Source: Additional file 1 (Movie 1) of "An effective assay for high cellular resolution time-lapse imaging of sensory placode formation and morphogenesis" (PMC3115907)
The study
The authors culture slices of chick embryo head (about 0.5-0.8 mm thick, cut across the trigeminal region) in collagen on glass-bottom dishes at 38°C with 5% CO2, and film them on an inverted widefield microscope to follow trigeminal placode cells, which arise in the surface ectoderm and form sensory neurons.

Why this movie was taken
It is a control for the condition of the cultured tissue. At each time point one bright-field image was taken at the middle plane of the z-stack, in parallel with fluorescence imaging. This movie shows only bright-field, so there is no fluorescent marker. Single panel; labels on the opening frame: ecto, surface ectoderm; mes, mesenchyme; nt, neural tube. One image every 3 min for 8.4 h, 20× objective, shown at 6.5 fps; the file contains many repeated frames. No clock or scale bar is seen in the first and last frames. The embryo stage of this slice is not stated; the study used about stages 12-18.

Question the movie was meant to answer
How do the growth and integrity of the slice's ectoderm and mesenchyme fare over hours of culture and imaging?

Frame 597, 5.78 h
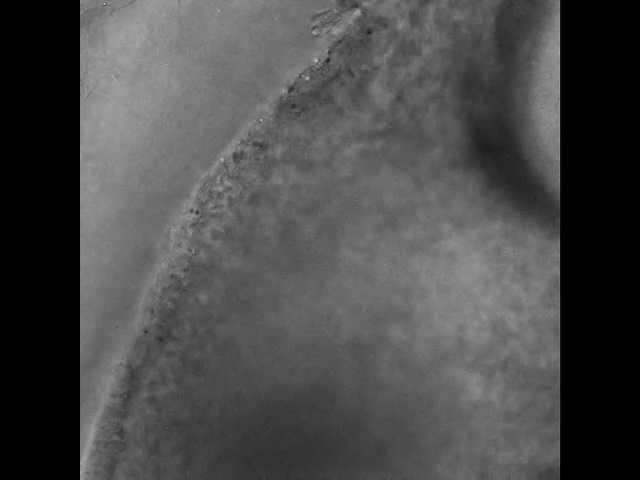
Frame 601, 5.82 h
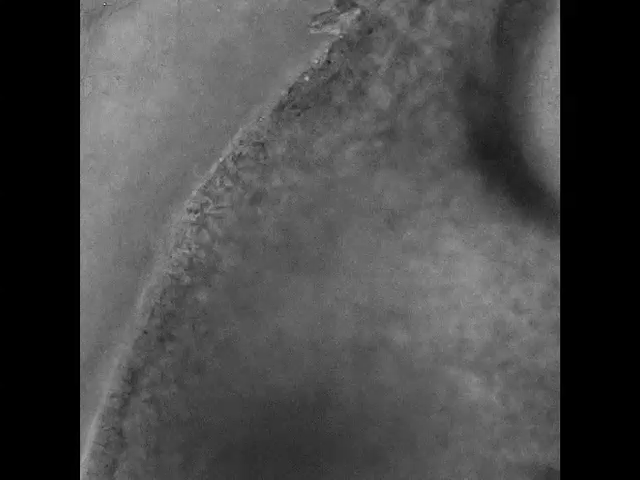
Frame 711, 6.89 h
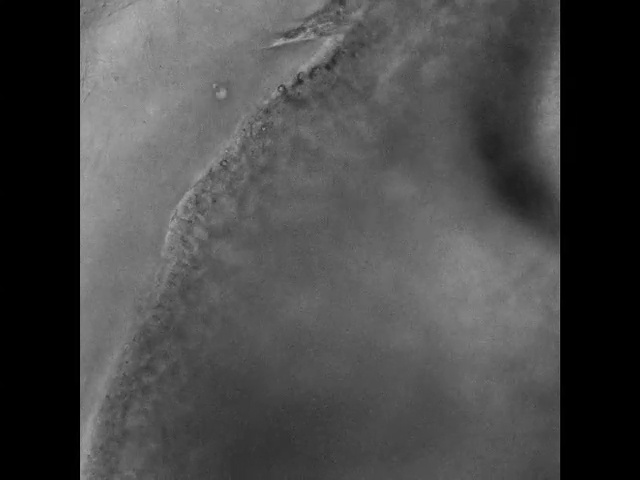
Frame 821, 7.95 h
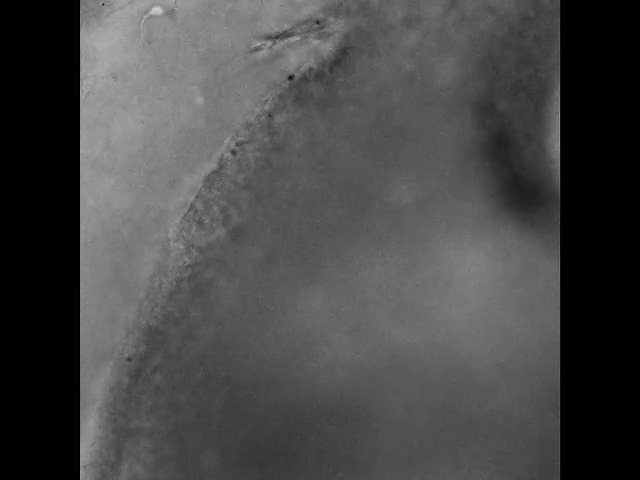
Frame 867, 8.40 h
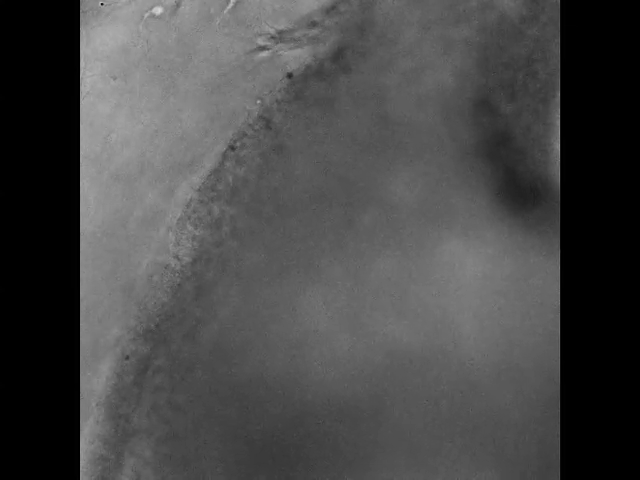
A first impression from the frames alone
A fast, shape-changing cell crawls back and forth in the collagen. Seen: a body appears at about 6.86 h. It is round at 6.89 h, elongated at 6.95 and 7.20 h, faint or slender at 7.44-7.67 h, and compact at 7.92-7.95 h, and it shifts by up to one or two of its own diameters between 3-minute images. Inference: if it is one cell, its speed, reversal and rounding suit an amoeboid cell such as an early macrophage better than neural crest, placode or mesenchyme cells. It appears only late, next to the most disturbed margin, so recruitment to damaged tissue is a testable idea. Its identity, its origin and its being one cell throughout are not shown.

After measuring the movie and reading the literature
A stray shape-changing body beside the slice
In one film of one chick head slice, a small shape-changing body, probably one live cell out of the tissue, shows in the surrounding gel in 25 consecutive images about 7 hours in; its type cannot be told, and chick embryo macrophages are reported not to be recruited to wounds.

The tests that would settle this could not be run: there is no z-stack, no label and no second bright-field slice. What follows rests on one body in one movie.

The first reader saw something real. At 408 min a faint blur appears in the gel, and by 411 min it is a distinct body about 30 px from the tissue. It is detected in 25 of 25 images to 483 min and gone at 486. It turns from granular and elongated to round, to a granular body with a clear bleb, to a pear with a tail, then nearly stops as a faint blob with a slender rod, and at 465 min shows a new curved process. It moves up to 26 px in 3 min, while two gel landmarks, the tissue edge and the projection move at most 2.2 px per step; a fifth, less reliable patch gave one 9-px outlier. A living, blebbing cell is the simplest reading. Debris or a dying cell passing through focus stays possible.

Crawling back and forth is less secure. The first large reversal coincides with a flip from dark to bright, and the second returns to where a second faint form had lain. At both flips of contrast the old site empties exactly as the new one fills, which favours one body changing focus, but exchange of two bodies is not excluded.

Macrophage is possible, not established. Chick macrophages exist from HH13 and are highly motile by HH17. Speed does not rule out crest: the inferred mean, about 2.2 um/min, lies near the 2.6 um/min that the source quotes for neural crest. Progenitors can turn amoeboid too, as shown in zebrafish. Recruitment to damage is untested here and meets contrary evidence: reporter-chick macrophages were not recruited to incisional wounds, including at HH16.

The body is not alone: two slower bodies reach the gel from 426 min, beside a projection growing since about 5.3 h. Late outgrowth, to which the authors say cranial slices are prone, is the simpler frame, though its cause is untested. The paper's four figures and text do not show or mention the body. The three other movies opened could not show an unlabelled cell.

Next step: the original fluorescence stack. An ectoderm label in the body would refute macrophage; its absence would leave crest, mesenchyme, blood and macrophage open.

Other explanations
Identity (exclusive):
1. Neural crest, mesenchyme or other contractile progenitor gone amoeboid, 40%. FOR: the source quotes neural crest at 158 um/h, 2.6 um/min, near the body's inferred mean, so average speed does not exclude crest as the first reader supposed; zebrafish progenitors become bleb cells under confinement and at wounds, and leave explants in LPA. AGAINST: no long protrusive phase in the first 30 min; the fish mode is persistent and faster (17 um/min).
2. Macrophage without recruitment, 30%. FOR: amoeboid look; chick macrophages from HH13, scattered at HH15, highly motile at HH17. AGAINST: no marker, stage unknown.
3. Macrophage recruited to damaged tissue, 5%. FOR: a disturbed margin nearby. AGAINST: reporter chickens showed no recruitment to incisional wounds, including HH16 eye wounds; no steady approach here; recruitment not tested in this movie.
4. Placode cell, 5%: 0.92 um/min on average and ingresses inward.
5. Blood cell, dying cell or debris, 20%. FOR: sudden entry and loss, contrast flips, satellites and blebs, 12 nearly still minutes. AGAINST: still landmarks, renewed process at 465 min.
Separate question, several objects passing through the plane: 35%. FOR: 444-468 min and the jumps. AGAINST: sites swap exclusively at both flips.
Compression artefact: rejected as the cause; it may affect fine texture and the faint left-behind blob.

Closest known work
Nearest: PMC4197536 (opened in passages): CSF1R-reporter chick macrophages, in tissue from HH15, highly motile, not recruited to wounds. Same: chick, same ages, motile shape-changing cells. Differs: labelled, in vessels, limb and eye.
PMC4328143 (opened in passages): zebrafish progenitors turn into fast bleb cells under confinement or at wounds and leave explants in LPA. Same: blebbing cell outside an explant. Differs: fish, induced, faster, more persistent.
PMC4369834 (opened in passages): yolk-sac macrophages from HH13; HH16-17 blood gives macrophages only with CSF1. Supports possible presence only.
PMC3224755 (opened in passages): mouse crest in embryos in collagen gel; uneven, sometimes wandering.
PMC3115907 (source, opened).
Left as new: only that one unlabelled body is seen moving in the gel beside one chick head slice.

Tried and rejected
Phase-correlation drift was unstable once bodies entered the patch; single-speck tracking over the whole period was reliable for one of four specks; replaced by step-by-step patch matching with a known-shift control. The residual test outside the ectoderm in Movies 4, 6 and 7 gave many hits, rising with glare (Movie 6), in all early frames (Movie 4) or scattered (Movie 7); only Movie 6 was checked by eye in close-up, and showed smooth glare. Not counted as absence. Ten searches found no closer match (32-35 and one already counted as the macrophage hit). Scale could not be calibrated from the movie.

